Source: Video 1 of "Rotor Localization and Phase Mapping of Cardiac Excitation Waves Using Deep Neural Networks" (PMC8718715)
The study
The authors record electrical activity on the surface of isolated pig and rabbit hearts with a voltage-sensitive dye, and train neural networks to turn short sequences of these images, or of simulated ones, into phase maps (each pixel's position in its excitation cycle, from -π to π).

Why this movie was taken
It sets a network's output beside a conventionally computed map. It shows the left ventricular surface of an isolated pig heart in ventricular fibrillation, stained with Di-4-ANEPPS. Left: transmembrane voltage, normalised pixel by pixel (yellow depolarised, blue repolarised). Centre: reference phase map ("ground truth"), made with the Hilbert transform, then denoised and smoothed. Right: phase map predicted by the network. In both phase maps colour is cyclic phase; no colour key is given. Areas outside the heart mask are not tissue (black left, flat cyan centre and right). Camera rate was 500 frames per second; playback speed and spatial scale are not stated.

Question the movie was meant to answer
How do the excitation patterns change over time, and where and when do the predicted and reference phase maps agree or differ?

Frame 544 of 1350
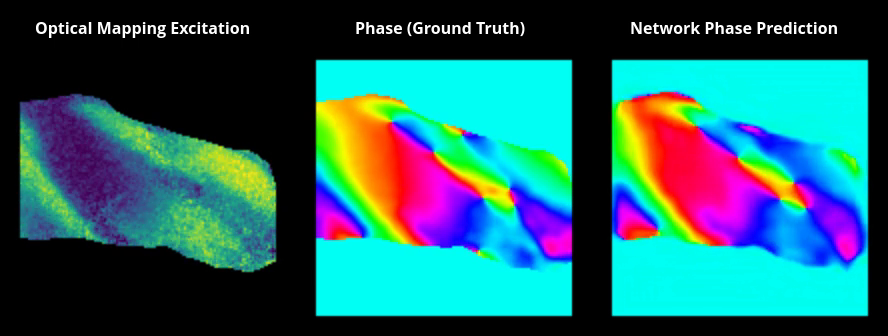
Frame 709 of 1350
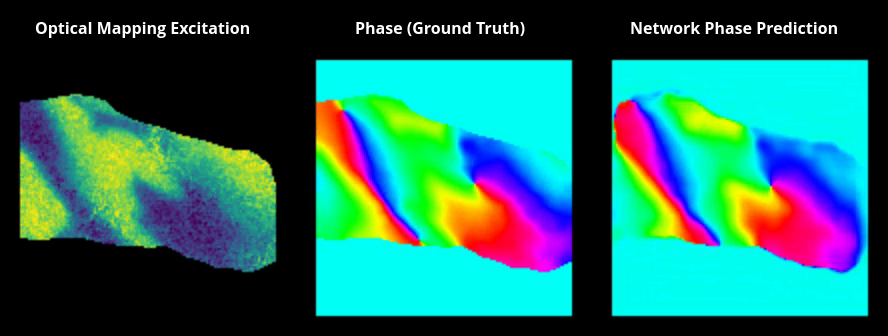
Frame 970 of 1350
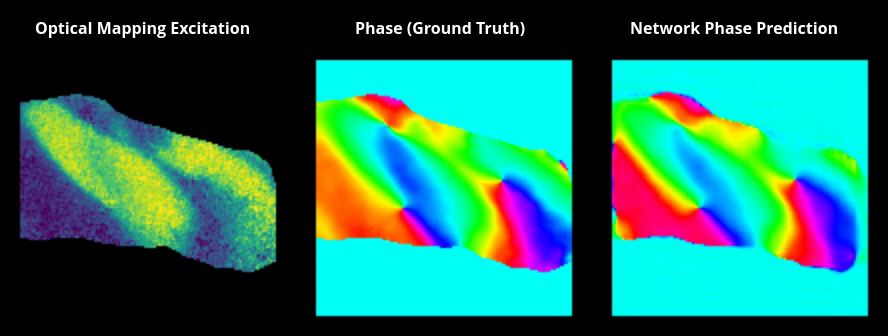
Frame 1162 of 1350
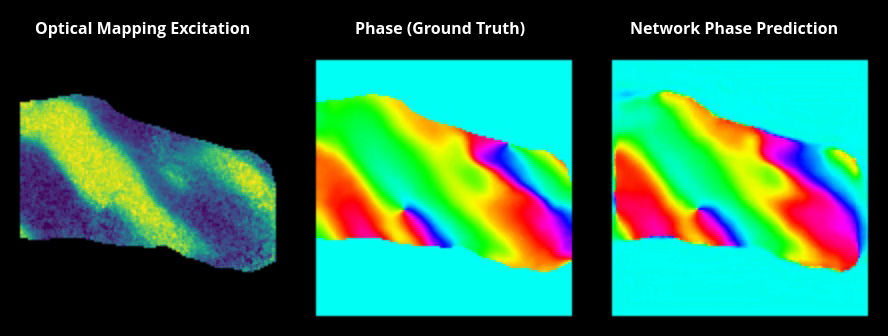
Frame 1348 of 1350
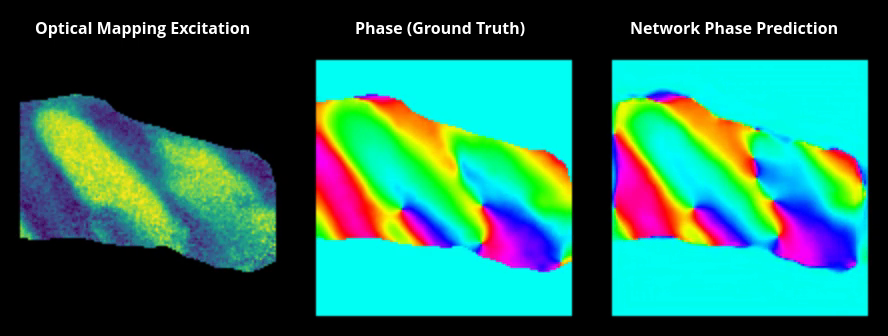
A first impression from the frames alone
The mid-ventricular pivot site is reused after its rotor has gone. Seen: a pivot sits mid-ventricle at 462, 616, 655, 709 and 770, later moves toward the far end, and is lost near 1156. At 1162 a small isolated spot depolarises in recovering muscle at about the old pivot site, ahead of the main band. At 1309 and 1348 a new far singularity lies close to the same site. The notes treat the 1348 circuit as new and do not mention this spot or the return. Inference: a structural feature, such as a fibre discontinuity, vessel or transmural connection, may attract pivots and let deep waves surface. Positions were judged by eye on contact sheets, so chance overlap is possible.

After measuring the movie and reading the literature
A wave surfaces twice where a rotor pivoted
In one fibrillating pig heart, 2 of 20 timed beats began as a small isolated spot near where a long-lived rotor had earlier turned; a later rotor centre also came near, but neither overlap clearly exceeds chance.

What is missing comes first. The claim that a structure attracts pivots needs tissue sections, a deep or endocardial recording and a longer movie; none exists here. The tests that could be run leave it unproven.

I decoded voltage and both phase maps, tracked singularities, and computed a third phase map from voltage. The old pivot is real: one singularity of constant handedness lasts from 460 to 1072, about nine turns. It is not a fixed point. It slides from (82,67) to (78,55) and then toward the far end, so its "site" is a strip, which makes later overlap easy.

The spot at 1162 is real. It covers over 100 pixels, is brighter than the gap separating it from the main band, and leads its readable neighbours. A second island, missed by the first reader, appears at 1327 within about two pixels of it. The other 18 of 20 timed beats there, including the one between, show ordinary wave passage. Caveats matter: both islands are separate in only 4 of 15 smoothing and threshold settings, and the first leads by about one frame when only every third frame was available. One such widely spaced pair among 14 foci is within chance (p=0.26). The first spot lies under 2 pixels from the old pivot path, but with eight focal sites such a hit is expected in roughly 10-30% of random draws.

The pivot's return is marginal. Over its whole track the late singularity is 12 pixels from the old mean; 6-7% of the surface is that close. In its last samples it is nearer in all three maps, 2-3.4 pixels from an old position (4-5%), a window chosen afterwards. It slid in along a diagonal and was seen for less than one turn. No signal signature marks the place.

The same analysis finds much tighter reuse elsewhere: at a low-signal notch near (42,72), pivots of opposite handedness fall within 2-3 pixels hundreds of frames apart.

Seen: an old pivot, two local islands, a nearby late singularity. Untested: breakthrough from depth (my preferred reading, 0.6), structure, attraction. All of it is one recording of one heart.

The source paper uses this recording to validate phase prediction; the passages and figures opened do not discuss reuse or breakthrough. The nearest work, in canine atria, has repeated new-wavefront sites that did not match singularity density (PMC6251188). What remains new is one ventricular example with two events.

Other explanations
1) Chance overlap of a wandering late singularity with a wide old pivot region. FOR: 6-7% of the surface is as close over the whole track; the old rotor itself shifts 12 px on average in 231 frames; under one cycle seen. AGAINST: the last samples lie nearer in all three maps (3-5%). About 0.7 for the pivot-return part.

2) Structural anchor (fibre discontinuity, vessel, transmural connection). FOR: repeated island, 2 of 20 beats. AGAINST: the pivot drifted and left; no lasting noise or amplitude signature at (76-80,56-66). About 0.08.

3) Island is the leading edge of the oncoming surface front, seen through depth-averaged optical signal or slow curved conduction, rather than breakthrough. FOR: merges with active tissue at low thresholds; 1162 is only 2.8 px from it and leads by 1.1 frames. AGAINST: a darker gap lies between island and main band, and 1327 is 9.5 px away at 0.45. About 0.25.

4) Automatic or Purkinje-type focus: not separable with one surface. About 0.1.

5) Noise, normalisation or Hilbert artefact. The islands are in the voltage panel over several samples and over 30 px. Sliding-window normalisation could shift apparent levels. About 0.05. Record-end effects may displace the late reference singularity by a few px.

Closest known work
Nearest: PMC6251188 (opened), optical mapping of canine cholinergic atrial fibrillation plus bilayer models. Three of four preparations had preferred sites of new wavefronts, stable across recordings; simulations reproduce such sites with a few transmural connections. Same: isolated new wavefronts repeating at a surface site, with singularity density mapped. Differs: atria; new-wavefront sites there did not correlate with singularity density (<0.13), which speaks against a general link. Left as new: one pig ventricular example, 2 events, near an old pivot path.

PMC6536150 (opened): simulated rabbit ventricular fibrillation; a U-shaped filament gives figure-of-eight re-entry on one surface and breakthrough on the other; it cites earlier work finding no role for fine structure. Differs: simulation, no site reuse.

PMC5032670 (opened): human post-infarction ventricular fibrillation by body-surface mapping; re-entry clusters at scar borders, repeated focal sites do not. Differs: scarred hearts, low resolution.

PMC6319787 (abstract only): rotors anchoring at fibrotic regions.

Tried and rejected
- Substrate signature by window: percentiles unstable at the site. At the notch (42,72) variance stays at the 0-19th percentile in all five windows; some of this is caused by singularities sitting there.
- Positive control for reuse: at that notch, opposite-handed tracks (253-388, 424-463) and a later one (844-1348, SD 1.2 x 2.1 px) lie 2.2-3.1 px apart, 0.2-0.4% of the surface. Much tighter than at the claimed site.
- Whole-movie pair test of long tracks: 14 pairs within 8 px against 6.3 expected, p=0.008; at 13 px, nearest the claimed site's separation, p=0.086. Not used for this site: tracks are broken fragments and cluster along lines and edges.
- Focal sites lie on pivot sites in general: no; five of eight have zero singularities within 3 px.
- Simulated draw of eight random sites onto the rotor path (last line of): invalid, because the observed distance of 0.0 came from averaging positions. Discarded; area fractions from a check used instead.
- Formal random-walk null: not simulated; the old rotor's own displacement (12 px in 231 frames) used as a guide.
- Rabbit dwell counts: no valid null, no conclusion.

